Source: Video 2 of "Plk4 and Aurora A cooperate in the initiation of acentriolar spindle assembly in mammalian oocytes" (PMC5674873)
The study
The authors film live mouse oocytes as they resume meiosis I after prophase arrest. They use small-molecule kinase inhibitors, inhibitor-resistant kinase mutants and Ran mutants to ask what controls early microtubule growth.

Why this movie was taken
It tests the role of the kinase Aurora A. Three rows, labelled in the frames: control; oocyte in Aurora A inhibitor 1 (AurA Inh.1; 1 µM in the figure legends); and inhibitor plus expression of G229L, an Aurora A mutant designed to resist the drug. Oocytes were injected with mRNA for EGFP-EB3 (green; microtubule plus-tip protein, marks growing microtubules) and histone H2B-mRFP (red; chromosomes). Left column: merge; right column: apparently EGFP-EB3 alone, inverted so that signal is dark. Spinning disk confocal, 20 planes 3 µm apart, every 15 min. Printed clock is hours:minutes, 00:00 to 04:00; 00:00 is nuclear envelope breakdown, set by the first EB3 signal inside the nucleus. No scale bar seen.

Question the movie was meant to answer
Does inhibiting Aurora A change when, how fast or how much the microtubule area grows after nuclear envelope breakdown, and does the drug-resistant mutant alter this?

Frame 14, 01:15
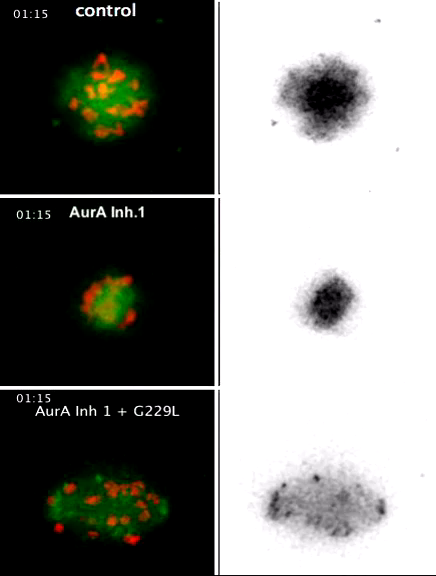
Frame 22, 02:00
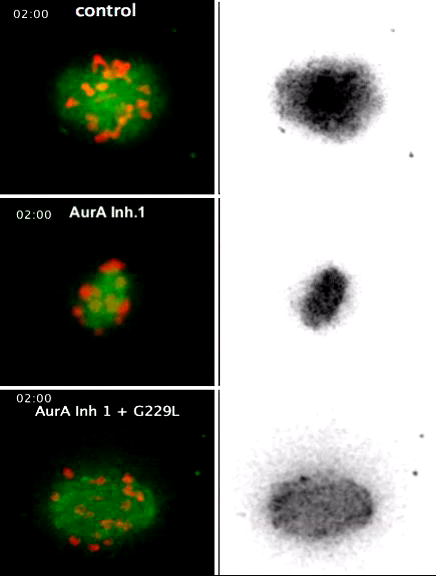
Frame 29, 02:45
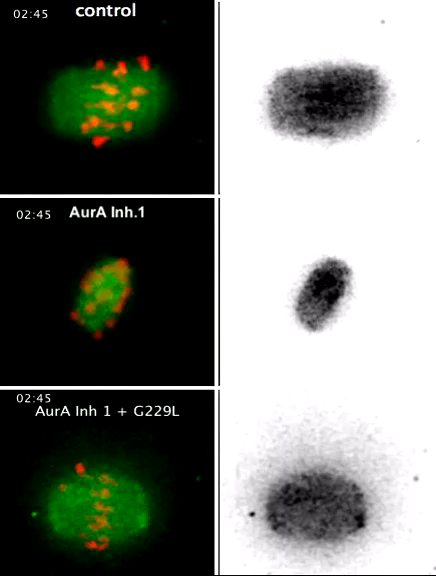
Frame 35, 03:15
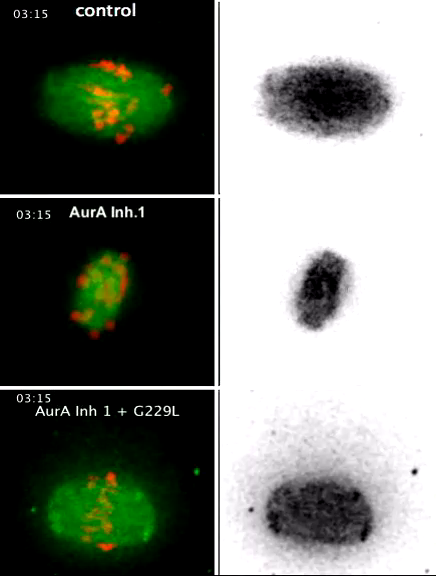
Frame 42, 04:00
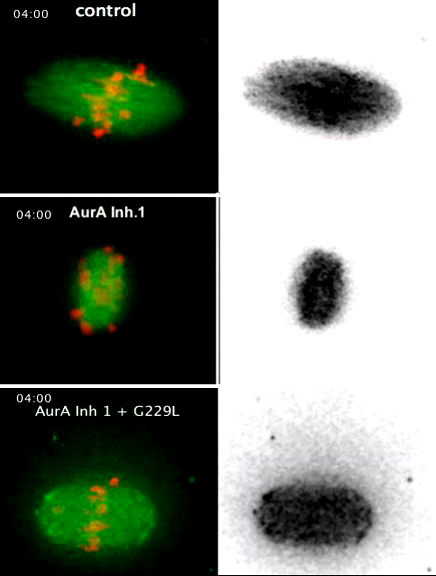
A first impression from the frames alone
The inhibited microtubule array never outgrows its chromosomes. Seen: from about 02:00 the control EB3 array, and from about 02:45 the G229L array, extend well past the chromosomes as pole regions free of chromatin. The inhibited array stays about as long as its chromosome mass, with chromosomes capping or flanking both ends through 04:00. It gains an axis and dense EB3 but no chromatin-free pole region. Inference: the remaining polymer may be mostly chromatin-dependent (Ran-type) assembly confined to the chromosome neighbourhood, and Aurora A may mainly be needed for the part that projects beyond it, through aMTOC output or stabilization away from chromatin. Spindle length would then be set by how far the chromosomes spread, and the missing plate and short length would share one cause. The reverse is also possible: failed congression may simply leave chromosomes at the ends of a short spindle.

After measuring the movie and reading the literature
Chromosomes stay out at the ends of short spindles
In the one mouse egg filmed to four hours with Aurora A blocked, chromosomes still sat at both tips of a short spindle and had not gathered at its middle; whether the short spindle or the failed gathering comes first was not tested.

Untested first: nothing here separates failed congression from weak elongation, and no 3D or aMTOC data accompany the movie. Only one inhibitor-alone oocyte was filmed to 04:00.

In a normal oocyte, chromosomes ride outward on a microtubule ball, then gather at the equator as the ball elongates. In the inhibited oocyte (1 of 1 to 04:00), chromosomes stick out beyond both array ends at every late time: overhang -0.11 at 02:00 and -0.20 at 04:00, against +0.47 in control and +0.72 in G229L. Control overhang at 02:00 is near zero, later than the finding states.

'Outgrowth' fits only part of this. From 02:00 to 04:00 G229L gains 69 px of overhang, 58 from chromosomes gathering. The control gains 49 px, 35 from lengthening, which favours length. The inhibited array lengthens 12 px while chromatin extent grows 21 px.

The look is not specific to Aurora A loss. It occurs in 1 of 4 untreated controls at 02:00 (Video 1, -0.20, becoming +0.50), in centrinone oocytes at 02:00, and to 04:00 in VX-680 oocytes with or without G229L. The other three controls at 02:00 are 0.08, 0.10 and 0.00, so the inhibited oocyte is not just a delayed typical control.

The Ran part of the first interpretation has some support: RanT24N lowers the residual area (n=13, Fig. 7B). Confinement to chromatin does not: in the single inhibitor + T24N oocyte EB3 extends beyond compact chromosomes (+0.36 at 01:15, falling to +0.13 at 02:00), though kinase inhibition may be incomplete. Fig. 6F shows an inhibited spindle at 5:45 with EB3 past its chromosomes, so 'never' holds only within this movie.

Best reading (inference, about 60%): a short spindle with chromosomes spread along it and congression late or failed, so that no chromatin-free pole appears by 04:00. This is close to the reader's own 'reverse' option. The paper already plots the components in populations: short spindles (2F), axis-directed spread (8C,E), delayed bipolarity (3E), and anaphase without proper congression (Fig. 2). The nearest outside paper opened, PMC8102010, reports short bipolar or monopolar spindles in Aurka knockout oocytes; PMC12457643 links weak elongation to misalignment after KIF11 reduction.

What remains new is small: a comparison of array length with chromosome extent, in one oocyte. Related Figs 5 and S3 were not opened as images because calls ran out. Deciding cause needs many oocytes in 3D, with aMTOCs marked, and pole length measured against chromosome position.

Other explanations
1. First reader's model: residual polymer is Ran-type and chromatin-confined, and Aurora A builds the part beyond (about 15%). FOR: RanT24N plus inhibitor (n=13) reduces area below inhibitor alone (Fig. 7B), so residual assembly is Ran-sensitive; MTOCs are fewer and smaller (Fig. 4G,H). AGAINST: in 1 of 1 inhibitor + T24N oocyte EB3 tufts project beyond the chromosomes on both sides, +0.36 at 01:15 falling to +0.13 at 02:00; Fig. 6F at 5:45. Limits: chromatin is compact there, kinase inhibition may be incomplete, and the movie stops at 02:00. Inhibitor + Q69L (1 oocyte) is also near zero or positive (-0.02 to +0.13).
2. Weak elongation is primary and failed congression follows (about 15%). FOR: control decomposition; Kif11-haploinsufficient oocytes. AGAINST: G229L gains overhang almost without lengthening.
3. Pure delay (about 5% alone). FOR: resembles the Video 1 control at 02:00. AGAINST: chromatin extent keeps growing along the axis to 04:00, and 3 of 4 controls are not negative at 02:00.
4. Projection or display artefact (about 5%). The sign holds in all 32 settings, but tilt is untested.

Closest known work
Nearest: PMC5674873 (source, opened): same drug and cells; short spindle, axis-directed chromosome spread, poor congression. Left as new: only the comparison of array length with chromosome extent, in one oocyte.
PMC8102010 (opened, passages): Aurka knockout oocytes are monopolar (about 55%) or short bipolar (about 45%; 15.92 vs 29.54 um), with unfragmented aMTOCs and TACC3 lost. Same short spindle; no overhang measure in the passages read.
PMC12457643 (opened, passages): Kif11-haploinsufficient oocytes, weak elongation with misaligned chromosomes. Different gene.
PMC2556383 (opened, passages): TPX2 controls oocyte spindle size and pole integrity through TACC3. Different perturbation.
PMC4501430, PMC5797964, PMC12056248, PMC11461192: search abstracts only.

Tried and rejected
Frames before about 00:45: the EB3 mask is only an MTOC, so overhang is meaningless. Video 4 'free fraction' is unstable for open chromosome rings (inhibitor alone 02:00, range 0.00-0.61); axial overhang used instead. First Video 1 output was truncated; re-run with a narrower set of higher red thresholds, so settings differ from Video 2. Videos 1 and 3 look stretched horizontally, so only within-row ratios are trusted there. EB3 brightness not compared between rows (saturated, scaled display). Micrometres not attempted. The claim that all controls pass through the negative state was dropped: 1 of 4 at 02:00.

